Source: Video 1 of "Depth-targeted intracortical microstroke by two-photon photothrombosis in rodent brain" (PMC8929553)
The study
The authors test a protocol for acting on single blood vessels at a chosen depth in the cortex of anaesthetised adult C57BL/6 mice, through a cranial window over the somatosensory cortex. A photosensitizer, rose bengal, is injected into the blood and excited by two-photon scanning at 720 nm.

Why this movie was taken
It shows one targeted vessel during the 720 nm scan, which both irradiates and images it. FITC-150k dextran labels the plasma (green channel, 525/50 nm); rose bengal is also in the blood (red channel, 607/70 nm), so plasma with both looks yellowish. Platelets and blood cells are not labelled. Single panel, scanned at 30 to 60 Hz; printed clock 0 to about 75.7 s. Scale bar 10 µm. If Video 1, the vessel is probably 30 to 50 µm below the surface, scanned at 31 mW.

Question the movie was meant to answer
Does the inside of the vessel, or the blood flow in it, change during irradiation, and if so when and where?

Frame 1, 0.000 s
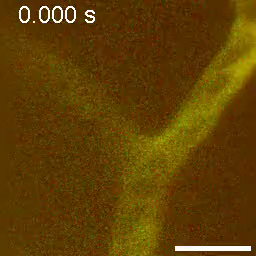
The vessel is a cortical capillary, roughly 5 µm across, where a well-filled arm meets a lower segment and a fainter third branch, which probably slopes out of the focal plane. Its wall is a single layer of endothelium, normally sealed by tight junctions and kept non-thrombogenic by nitric oxide, prostacyclin and surface anticoagulants, so red cells pass in near single file and platelets do not stick. FITC-dextran and rose bengal mark only the plasma; cells and platelets appear as gaps in it.

The experiment turns this plasma into a local source of injury. Two-photon excited rose bengal generates singlet oxygen, which acts within a very short distance of where it forms. In other photothrombosis work, reactive oxygen damages endothelium and activates platelets, and adherent neutrophils have also been suspected of plugging capillaries (PMC10581236).

At the start the lumen is open: labelled plasma runs continuously from the upper arm through the junction into the lower segment, with no fixed void and no obvious dye leaking into the tissue. A darker streak along the middle of the upper arm, flanked by brighter plasma, is probably blood cells travelling centrally and blurred by their motion. One frame cannot show flow, so its speed and direction remain open.

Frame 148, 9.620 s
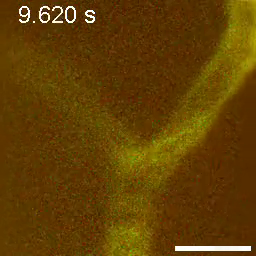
The capillary is still perfused almost ten seconds into irradiation. Dark, cell-sized gaps bordered by labelled plasma lie at a different place in the upper arm each time, and plasma-rich and cell-rich stretches alternate in the lower segment. This turnover supports the earlier reading of the central streak as passing blood cells, probably mostly red cells, rather than something fixed to the wall. In healthy cortical capillaries red cells usually travel at about a millimetre per second or less, so they would cross this field in tens of milliseconds; these views are too far apart to follow one cell or to give direction or speed.

No gap persists at the wall or junction, the lumen keeps its width, and no dye spreads into the tissue. Singlet oxygen is presumably already forming, but any endothelial injury has not yet produced a visible platelet deposit or a gross leak. Single unlabelled platelets, or early adhesive changes in the endothelium, would escape detection here.

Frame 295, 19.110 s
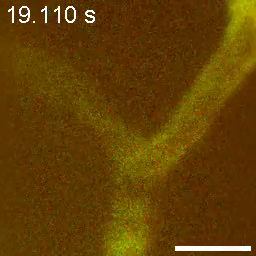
The capillary is still perfused at 19 s, and no lasting occlusion has formed. Plasma-rich and cell-rich stretches keep replacing each other in the upper arm: the central gap seen earlier is now largely filled with labelled plasma, so blood cells are still passing and not lodging there. The third branch also brightens and fades, probably as its plasma content varies, though small focus shifts could contribute.

The neck of the lower segment, just below the junction, is worth watching. It is repeatedly dimmer than the plasma further down, but its extent varies and it refills at times, so passing cells or a wall sloping out of focus explain it as well as early platelet adhesion.

The lumen keeps its width and no dye spreads into the tissue. Endothelial oxidative injury may be accumulating, but it has not visibly breached the barrier to 150 kDa dextran or stopped flow.

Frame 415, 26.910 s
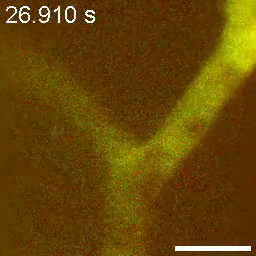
The upper arm switches abruptly, within about a quarter of a second, from crowded with cells to filled with plasma. Until about 26.6 s cell gaps and plasma replaced each other at every view, as before. At 26.78 s bright plasma occupies the arm from its far end to about the middle, with dimmer, cell-rich blood still ahead of it, and by 26.91 s it has reached the mouth. That advancing edge gives the flow direction: from the far end toward the junction. A fall in red-cell delivery from upstream is the likeliest cause, either as a chance plasma-rich stretch or because something upstream or in the arm now holds cells back. A focus change is unlikely, because the vessel outline has not shifted to match.

A gap about 2 µm across, close to platelet size, now lies against the upper arm's outer wall, roughly 6 µm from the junction, and a dim band crosses the arm's mouth. Either could be a slow or passing cell, and adhesion would require the gap to persist. The neck below the junction carries plasma about as bright as the segment beneath it, which weakens the case for a platelet deposit there. No dextran leak is visible.

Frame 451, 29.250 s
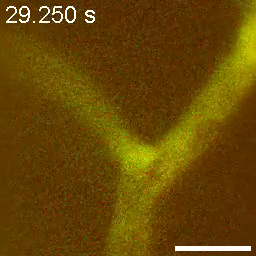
The upper arm stays plasma-rich, and something about 2 µm across has stuck near its outer wall. The gap seen at 26.9 s recurs at the same place, roughly 6 µm above the junction, in more than four of every five views since, while the plasma around it stays bright. A freely carried cell would have gone within a fraction of a second, so an adherent platelet or small platelet group is the likeliest reading, although platelets are unlabelled. The shallow notch on the outer wall now is this same body.

Blood cells still pass it. Near 29.0 s a long central gap rimmed by plasma occupied the arm, and plasma had returned by the next view, 0.13 s later. Cells now come singly or in short trains between long plasma stretches, so red-cell traffic has fallen sharply but flow has not stopped.

Plasma fills the inner corner of the junction and the third branch is brighter, but the whole vessel is displaced sideways by about a micron in this view, so tissue motion probably contributes. No constriction or dextran leak is visible.

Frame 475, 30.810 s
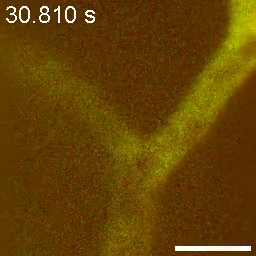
The small body on the upper arm's outer wall is still attached, while single blood cells slip past it. It lies at the same place in about nine of ten views in this interval, including those in which plasma brightens around it. This supports platelet adhesion to irradiated endothelium over a passing red cell.

The arm otherwise remains plasma-rich. At its upper end a cell-sized, plasma-rimmed gap appeared near 29.6–29.9 s and gave way to plasma; others came near 30.4 s and now. Each earlier one was gone within a few tenths of a second, so cells are still delivered at intervals and none has lodged there.

The junction and lower segment lost plasma for about 0.3 s from 29.4 s, with the third branch dim too. The sideways displacement seen at 29.25 s had ended by then, so a cluster of cells entering from the third branch is a better explanation than focus. They dim again now, probably also for passing cells, as they had been steadily bright for a second in between. No sustained narrowing of the whole lumen and no dextran leak are visible.

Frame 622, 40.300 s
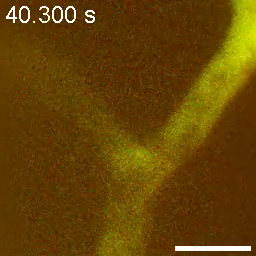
A deposit is probably growing on the upper arm's outer wall while the capillary stays perfused. The attached body kept its place until about 37 s, then merged into a broader dim zone. Just downstream, plasma along the outer wall at the arm's mouth has fallen by about a quarter since 30 s and no longer refills between passing cells, whereas the outer wall further up the arm has not dimmed. A focus change would not select one wall at one place so easily, so platelets accumulating on injured endothelium are the likeliest cause. The shallow notch at the mouth is part of this lasting zone.

Cells still pass. Dark gaps filled much of the arm near 31.5–31.7, 35.0, 37.5 and 39.5 s, and plasma returned within about 0.3 s each time. They come at roughly one per second in the views sampled, separated by plasma, so the deposit narrows the path without closing it. Gaps at the far end likewise cleared.

The vessel is displaced briefly about every 2.4 s, probably by breathing, and some dimmings coincide with this. The third branch is dimmer at the end, too briefly to infer lost flow. No dextran leak is apparent.

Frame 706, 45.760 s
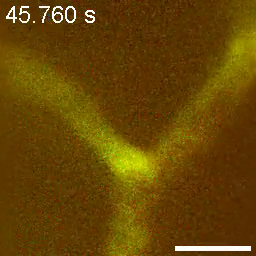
The upper arm still carries cells past a lasting dim zone at its mouth, so the capillary is narrowed but perfused. Plasma-rimmed gaps crossed the arm near 41.5, 42.0, 42.3, 42.5, 42.9 and 43.9 s, each cleared within about 0.3 s, so none lodged. In the intervals between them plasma along the outer wall at the mouth stays depleted, as it was at 40 s, which fits adherent platelets rather than repeated chance passages. Further up, the outer-wall plasma nearer the far end has also weakened since about 44.5 s.

The third branch, dim at 40 s, is clearly open: it and the junction brightened, most strongly after 44.5 s, while the vessel settled slightly to one side. The tissue probably moved in depth and brought the sloping branch into focus, which could also account for part of the arm's weakening.

The arm is dim and blurred at 45.8 s. It was filled one view earlier, and the vessel is making its regular displacement, so this is probably tissue motion, with a passing cell possible, and not clot or constriction. No dextran leak is evident.

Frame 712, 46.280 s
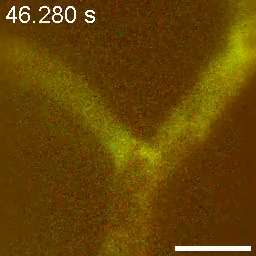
The upper arm has refilled with labelled plasma, so its thinning at 45.8 s was neither lasting constriction nor a fixed clot. Plasma had returned along nearly the whole arm by 46.02 s as the vessel moved back and the third branch dimmed, which points to tissue motion. At 46.15 s the lower half of the arm went dark again while the far end stayed bright, and it has now refilled; with the displacement over, that was probably one or more blood cells passing.

The dim zone on the outer side of the mouth did not refill with the rest. Plasma enters the junction along the inner side, so the narrowing there persists and adherent platelets remain the likeliest cause.

The bright plasma pool in the junction held until about 46.15 s, then split into two patches around a dim gap. A blood cell entering the junction is the likeliest cause, and the lower segment dims at the same time, as if cells were moving through it. A tethered aggregate in the junction would have to persist. No dextran leak is evident.

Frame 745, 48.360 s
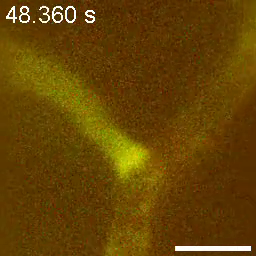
The upper arm has lost nearly all its plasma signal, the most complete dimming so far, but this is probably the tissue moving and not the vessel closing. It falls on the regular displacement that recurs about every 2.5 s: the vessel is shifted by slightly under a micron, the arm fades along its whole length including the far end, and the sloping third branch is at its brightest. One view earlier, at 48.23 s, the lower half of the arm was dim while the far end was still bright, so cells passing just before may add to it. Only failure to refill would indicate occlusion.

Before that, the arm carried plasma and isolated cells. A dim stretch at 46.5–46.7 s, probably blood cells, had cleared by 46.8 s, and another at 47.8 s cleared by the next view. The gap inside the junction also refilled by 46.5 s, so it was a passing cell.

Throughout, the outer side of the mouth stayed dim and plasma passed along its inner side. That persistence makes an adherent deposit there more likely than brief hold-up. No dextran leak is evident.

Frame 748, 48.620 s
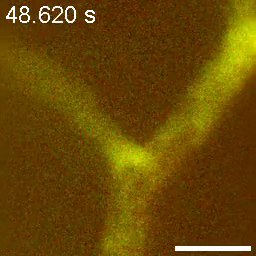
The upper arm has refilled within 0.26 s, so its near-complete dimming at 48.4 s was not a lasting occlusion. The third branch dimmed as the arm returned, and the vessel moved back by slightly less than a micron, completing one of the displacements that recur about every 2.5 s. Breathing is the likely source. At 48.49 s plasma was back at the far end while a dim stretch still lay mid-arm; that stretch has now filled and was probably one or more red cells passing.

The outer side of the arm's mouth remains dim while plasma joins the junction along the inner side. The dimness there has now outlasted many passing cells and several displacements, so a lasting platelet deposit is more likely than a red cell, although the sloping wall could exaggerate it. Flow past it continues. No dextran leak is apparent.

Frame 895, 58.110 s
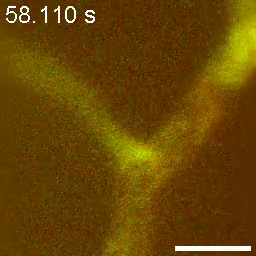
A cell-sized, rose bengal-rich body has just been carried in from the far end and is lodging in a stretch that was already narrowing. It appears in the far-end plasma at 57.6 s, pauses for about 0.3 s some 12 µm short of the junction, then slides on to mid-arm by 58.1 s, roughly 10 µm in half a second. This is far slower than the cells before it, which crossed the arm between views. The body excludes dextran yet is brighter in rose bengal than the plasma it displaced, so dye is bound to it or inside it. A leukocyte, a platelet clump shed upstream or an injured cell could look like this.

Its stopping place had been prepared. From about 50–52 s the far-end plasma ended in a steady, blunt front, with fixed dim islands beyond it, especially along the outer wall. That is probably adherent platelets narrowing the lumen. Dark stretches beyond the front, as at 53.3, 53.6, 53.8, 54.7 and 56.2 s, cleared by the next view or two, so cells still squeezed through; only the 53.3 s one coincides with tissue displacement. The junction stays plasma-filled, with no evident dextran leak.

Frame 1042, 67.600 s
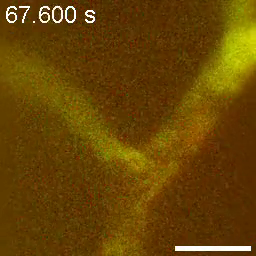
The upper arm is now blocked to blood cells. Since the rose bengal-rich body settled mid-arm at about 58.2 s, against the outer wall, its position and the blunt plasma front upstream have not moved, and no cell has been seen to cross the arm, where roughly one per second passed before. Weak plasma remains along the inner wall. Where the body lies, rose bengal signal rose by about a fifth as dextran fell by about a quarter, so the dye is concentrated there and not merely less displaced. A trapped leukocyte, a platelet clump or an injured cell fits; ordinary red cells alone would be expected to look dark.

The junction is obstructed next, and from the other side. Its plasma pool held until 65.9 s. A dim body then travelled down the third branch, about 10 µm in half a second, entered the junction near 66.2 s and stayed; plasma there fell by about 40%, rose bengal less, leaving a tongue from the third branch and a thin strip along the outer wall. The neck of the lower segment dims with it. Blood in the third branch was therefore moving toward the junction until then. A tissue displacement at 66.4 s is separate, because the loss began earlier and lasted. No dextran leak is evident.

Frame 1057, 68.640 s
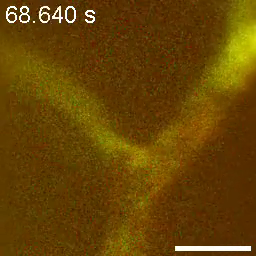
The upper arm's block holds through this second. The blunt plasma front stays in place relative to the vessel at every closely spaced view, and the rose bengal-rich, dextran-poor body stays against the mid-arm outer wall. Before it lodged, isolated cells crossed this stretch in a fraction of a second; none does now, so cell flow through the arm has stopped. The faint plasma along the inner wall shows that the lumen is not completely filled, so slow seepage remains possible.

The thin plasma strip along the junction's outer wall lost definition by about 68.4 s, leaving a broader dim zone relatively rich in rose bengal. The body that entered from the third branch may be settling, or more cells may be packing behind it, but a sideways shift of about half a micron could also have changed the optical section. The third branch still holds plasma up to the junction; its small fluctuations are too weak to prove flow. No dextran leak is evident.

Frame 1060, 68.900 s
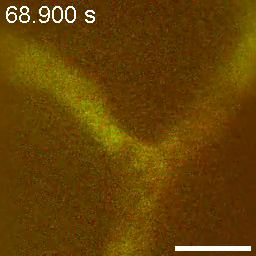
The upper arm remains blocked, and the sudden dimming of its plasma is probably tissue motion rather than the clot growing. Over 0.26 s the bright plasma beyond the block faded and its blunt front blurred, while the third branch broadened and brightened and the vessel shifted by nearly a micron. This trade-off accompanied the arm's dimming near 46 and 48 s, and both times the arm soon refilled. The mid-arm zone blurs too but stays rose bengal-rich and dextran-poor, so nothing suggests that the trapped cells or adherent platelets have cleared. Extension of the packed cells toward the far end is possible, but would require the plasma to stay dim.

In the third branch, the brightest plasma now ends a few microns short of the junction, instead of reaching it, with dimmer plasma beyond. Cells or aggregate at the branch's mouth could displace dye this way, though the changed optical section could also do so. The lower segment keeps weak plasma, and no dextran leak is evident.

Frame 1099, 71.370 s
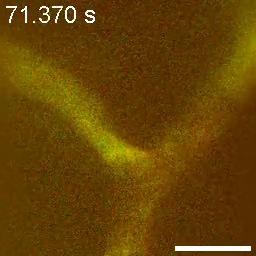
The block persists while the tissue sits displaced for about two and a half seconds, so most of the brightness changes here are optical. From 68.8 s the vessel stays shifted by roughly a micron, unlike the brief displacements before it. The arm's far-end plasma recovers only partly at 69.0 s, sinks to well under half its former level by about 70.2 s, and is still low now, while the sloping third branch brightens and then eases in mirror image. That smooth exchange, with no change in the lumen's layout, argues against clot extension along the arm. The rose bengal-rich body remains mid-arm.

In this section the third branch's plasma ends in a blunt edge on the outer side and a thin tongue along the inner corner, with a dim, relatively rose bengal-rich junction beyond. This is the place where the dim body from the third branch stopped at 66 s, so the edge probably outlines that body. Its sharpness, however, belongs to this displaced view and does not by itself show new growth.

The lower segment holds only weak plasma, which may be stagnant or slowly fed. No dextran leak is evident.

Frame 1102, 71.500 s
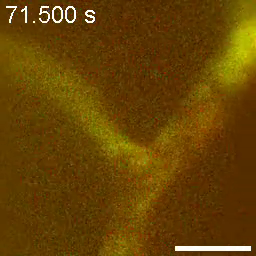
The block in the upper arm holds, and the arm's brighter far-end plasma is tissue moving back into the focal plane rather than blood flow resuming. Within 0.13 s the plasma brightened to its earlier level and its blunt front sharpened at almost the same place, while the third branch dimmed and the vessel returned from its sustained shift. Flow breaking through would have carried plasma past the front toward the junction.

With the arm in better focus, the occluded stretch is not uniform. A narrow dim gap separates the front from fainter plasma along the inner wall, and the rose bengal-rich, dextran-poor body still lies against the mid-arm outer wall. It and the platelets probably held around it fill most of the lumen, leaving a thin path where plasma may seep or simply stagnate.

The third branch's blunt outer edge has softened with the change of focus, but the junction has not regained the plasma pool it lost at 66 s, so its obstruction stands. No dextran leak is evident.

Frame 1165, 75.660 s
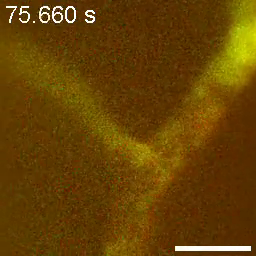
The upper arm stays blocked to the end of the recording, but blood just beyond the block is still moving. At 73.6 s a sharp-edged, plasma-rimmed gap, probably a blood cell, appeared in the far-end plasma and was gone within about 0.4 s, while the blunt front a few microns away held its place. Cells may be diverted into a branch outside the field, or shuttle in a dead end.

The rose bengal-rich, dextran-poor body has not moved or faded at the mid-arm outer wall. The faint plasma along the inner wall and the dim islands around it also keep the same layout they had when the body lodged. The lumen is therefore incompletely filled, but nothing shows plasma passing; slow seepage is possible and stagnation is equally consistent.

In the junction a thin plasma strand runs from the third branch to the outer wall, so the obstruction there is incomplete too. Plasma in the neck of the lower segment is at its weakest, and flow there remains unproven. Cells have been stopped in the arm since about 58 s, without evident dextran leak.

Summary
This cortical capillary carries labelled plasma past unlabelled blood cells, while two-photon excited rose bengal probably produces singlet oxygen at the plasma–endothelium interface. In other photothrombosis work this injury damages endothelium and activates platelets (PMC10581236). It closes in steps. Until about 26.6 s cells stream through the upper arm and its pattern changes at every view. At 26.8 s plasma sweeps in from the far end within a quarter of a second; afterwards cells pass only singly or in short trains, and a gap about 2 µm across stays near the outer wall until about 37 s. By 40 s the outer side of the arm's mouth is lastingly plasma-poor, and from 50–52 s a steady blunt front and fixed dim islands mark a second narrowing upstream, probably adherent platelets. At 57.6–58.2 s a rose bengal-rich body slides in from the far end and lodges mid-arm; no cell is seen to cross afterwards. At 65.7–66.3 s a dim body comes down the third branch and displaces the junction's plasma. Thin plasma strips persist to 75.7 s, and no dextran leak is evident.

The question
Yes: both the lumen's contents and cell flow change during irradiation. Cell traffic falls abruptly at 26.8 s, plasma-poor deposits are visible from then at the arm's outer wall, cell passage through the arm stops at about 58.2 s, and the junction is obstructed from about 66 s. Flow in the arm and third branch ran toward the junction, as the moving plasma edge and the two arriving bodies show; normal red-cell speed was not measurable. The dimmings at 45.8, 48.4 and 68.9–71.4 s are not closure: the tissue was displaced, as it was briefly about every 2.5 s, and the arm refilled or kept its layout. Platelet identity is inferred from size, place and persistence. Without an unirradiated or dye-free control, the movie alone cannot show that irradiation caused the block.

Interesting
1. The final plug arrived rather than grew in place. It is cell-sized, excludes dextran and is brighter in rose bengal than the plasma it displaced. A wider vessel filmed in the same study carries similar rose bengal-rich bodies with the flow before it blocks, while its stalled red cells look dark. A leukocyte, platelet clump or injured cell is therefore more likely than red cells; neutrophils have been suspected in similar blocks (PMC10581236). I am confident of the arrival, not of the identity. Label platelets and neutrophils.

2. Red-cell traffic fell half a minute before the block. A small deposit may divert cells into other branches while plasma still passes, or something outside the field may hold cells back. The drop is clear, its cause is not. Line scans in all three branches, with labelled red cells, would separate these.

3. The deposits favoured the arm's outer wall near the mouth and a site some 12 µm upstream. Local shear, or uneven excitation of a sloping vessel, could select them. This is one vessel; compare many junctions in three dimensions.

